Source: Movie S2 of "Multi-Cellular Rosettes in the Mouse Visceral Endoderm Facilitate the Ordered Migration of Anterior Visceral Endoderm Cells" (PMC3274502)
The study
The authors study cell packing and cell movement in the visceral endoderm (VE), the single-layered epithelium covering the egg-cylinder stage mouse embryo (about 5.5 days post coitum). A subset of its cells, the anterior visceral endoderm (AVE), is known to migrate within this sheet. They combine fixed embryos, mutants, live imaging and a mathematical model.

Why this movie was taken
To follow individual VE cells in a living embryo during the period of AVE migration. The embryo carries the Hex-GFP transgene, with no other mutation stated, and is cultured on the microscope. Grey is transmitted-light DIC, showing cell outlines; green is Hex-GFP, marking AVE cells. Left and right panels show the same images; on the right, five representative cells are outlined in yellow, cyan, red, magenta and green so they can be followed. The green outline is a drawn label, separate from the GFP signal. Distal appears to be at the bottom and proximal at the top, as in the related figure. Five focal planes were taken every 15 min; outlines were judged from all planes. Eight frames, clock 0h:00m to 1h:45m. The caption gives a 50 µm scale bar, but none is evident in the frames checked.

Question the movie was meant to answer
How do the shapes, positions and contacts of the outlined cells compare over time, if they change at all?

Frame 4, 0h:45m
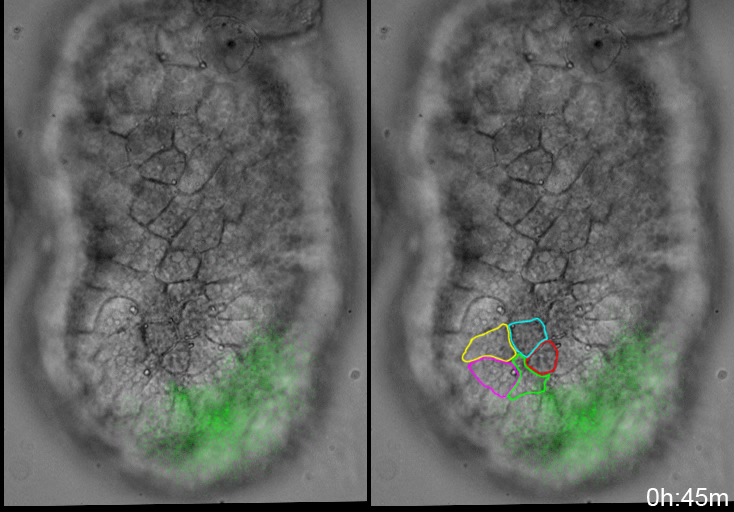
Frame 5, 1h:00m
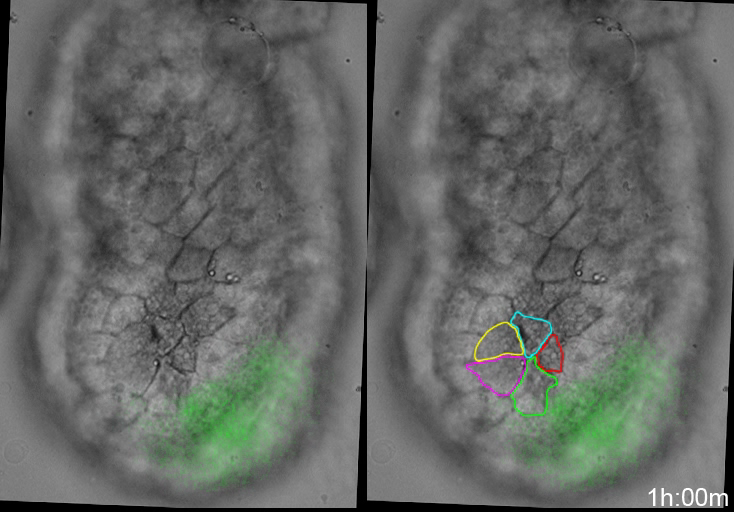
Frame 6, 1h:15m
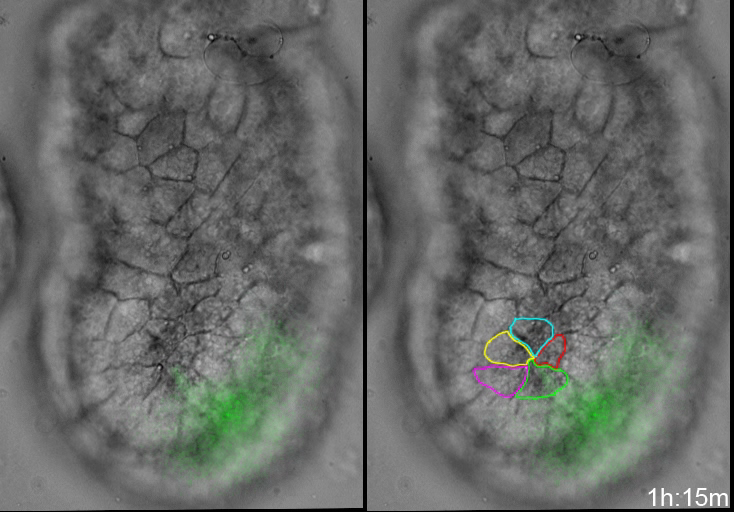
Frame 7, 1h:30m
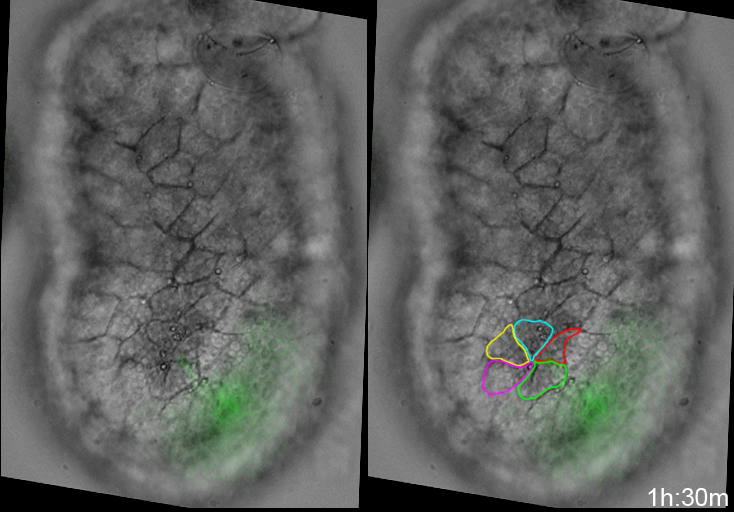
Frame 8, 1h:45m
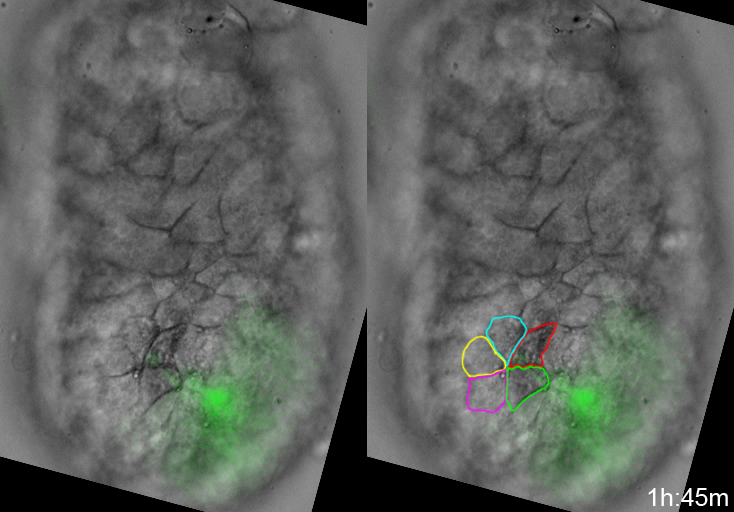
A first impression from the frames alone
A Hex-GFP finger lengthens toward the rosette vertex and crosses cell outlines. In the unannotated panel, a narrow Hex-GFP process is seen at 1h:15m, is longer at 1h:30m and ends beside the vertex at 1h:45m. It does not follow the apical borders of the outlined cells, which fits a protrusion at another depth. AVE cells are known to send out basal protrusions. What would be new is its apparent aim at a multicellular vertex. Inference: the vertex could be a mechanically favourable path or target, or the protrusion could help pull the cells together. The coincidence may also be chance.

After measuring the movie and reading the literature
Migrating cell's finger passes beside a rosette centre
In one living mouse embryo, one thin finger from the migrating cell group crosses the outlines of unlabelled neighbours as they close into a rosette, but it passes beside the rosette centre and most resembles the basal protrusions already described for these cells.

What cannot be tested comes first: the movie has no depth information and no membrane label, and no second embryo with visible GFP was available. Everything below rests on one finger, seen in 3 of 8 frames.

The anterior visceral endoderm migrates through a sheet of unlabelled cells. The first reader saw a green finger leave the migrating group and proposed that it grows toward the point where five outlined cells meet.

The finger is real. A stripe 3-5 µm wide, with almost no green beside it, leaves the Hex-GFP domain at 1h:15m and remains at 1h:30m. Its visible reach is about 11, 13 and then 19 µm, the last only if the spot in frame 8 belongs to it; the two join or split depending on threshold. It crosses the drawn outline of a neighbour, so weak expression throughout that cell does not explain it. A copy at half brightness would have been detected in the tested window in frames 1-5; a copy at 35% mostly would not (correcting). A broader projection is seen by eye at 0h:45m and is gone at 1h:00m. With planes 10.78 µm apart, a plane change could produce some of this.

The aim is not supported. The tip stays about 6 µm from the vertex in all three frames, and the axis passes it by 8, 12 and 14 pixels; random directions come as close in 23-34% of draws. One measurement goes the other way. The five outlines drew in from 14 to about 7 pixels by frame 4 but reached 3 pixels only in frames 7-8, while the finger is present. The rosette therefore finishes closing alongside the finger, and timing does not exclude a role. Cause is untested.

The simplest account is a known one. AVE cells insert basal projections between neighbours, and these extend, partly retract and re-extend at new angles (PMC2914637); the same laboratory had described them overlapping cells ahead. Basal position here is inferred. A thin hidden AVE cell remains possible. The direction, up and left with anterior to the right, is less typical of the published projections, which are predominantly forward.

The source paper shows the finger unlabelled in Fig 4C' and D' and mentions AVE protrusions in general. Figures 1, 2, 3, 6 and 7 contain no test of protrusion tips against vertices, and I found none in the papers opened. Movie S3 has no green signal and S4 is a simulation. What is left as new is one unproven proximity.

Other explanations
(1) A thin, partly hidden Hex-GFP cell or narrow apex wedged between outlined cells: about 12%. For: hidden AVE cells with small apical surfaces are described, and a DIC line runs close to the shaft in frames 7-8. Against: no closed outline seen around it. Not excluded without depth or membrane label.
(2) Weak expression within the green- or red-outlined cell: about 3%. Against: a 3-5 µm stripe with near-zero flanks, not cell-wide.
(3) Vertex targeting, or pulling cells into the rosette: about 6%. For: final closure (about 7 to 3 px, frames 6 to 7) coincides with the finger. Against: constant gap, axis miss, 23-34% chance coincidence; most of the drawing-in came earlier.
(4) Signal above the plane, debris or another artefact for the whole finger: about 4%.
Separate question, the apparent growth: plane change or brightness may account for it, about 30%. Planes are 10.78 µm apart, noise and display brightness change in frames 7-8, and frames are re-rotated. The frame-8 spot may also be a separate fragment, which would shorten the reach.

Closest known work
PMC2914637 (opened): nearest. Same: Hex-GFP AVE cells insert long basal projections between neighbours, with extension, retraction and re-extension at a new angle; vertices of 6-7 cells also seen. Differs: mainly proximal, and no projection is related to a rosette vertex in the passages read. What is left as new: only an unproven proximity of one tip to one rosette centre.
PMC3042994 (opened): same laboratory; movie legend describes AVE basal projections overlapping Epi-VE cells ahead. No rosettes in the passages read.
PMC4216468 (opened): review raising the idea that basal projections draw VE cells together; rosettes discussed separately.
PMC11511681 (opened): light-sheet lengths of basal projections; no rosette relation in the passages read.
PMC6553843 (opened): only a reference matched.
PMC11294460 (abstract only): migrating cells preferentially breach monolayers at multicellular vertices; dendritic cells, another system.

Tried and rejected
First injection test claimed detection at 35% strength; rejected as biased and replaced by a check (reliable from 50%). First automatic rosette centre suffered colour mixing and failed fills; vertices for the tip gap were set by eye with 3 px jitter, and agree with the cleaned centres of a check within about 5 px in frames 6-8. The eye-picked vertices in frames 4-5 left yellow and magenta 6-12 px away, which overturned my claim of early convergence. Threshold sweep 5-18 changed the tip gap by about 2 px. GFP centroid drift as migration direction was small and affected by frame rotation. Movies S3 and S4 cannot serve as repeats.

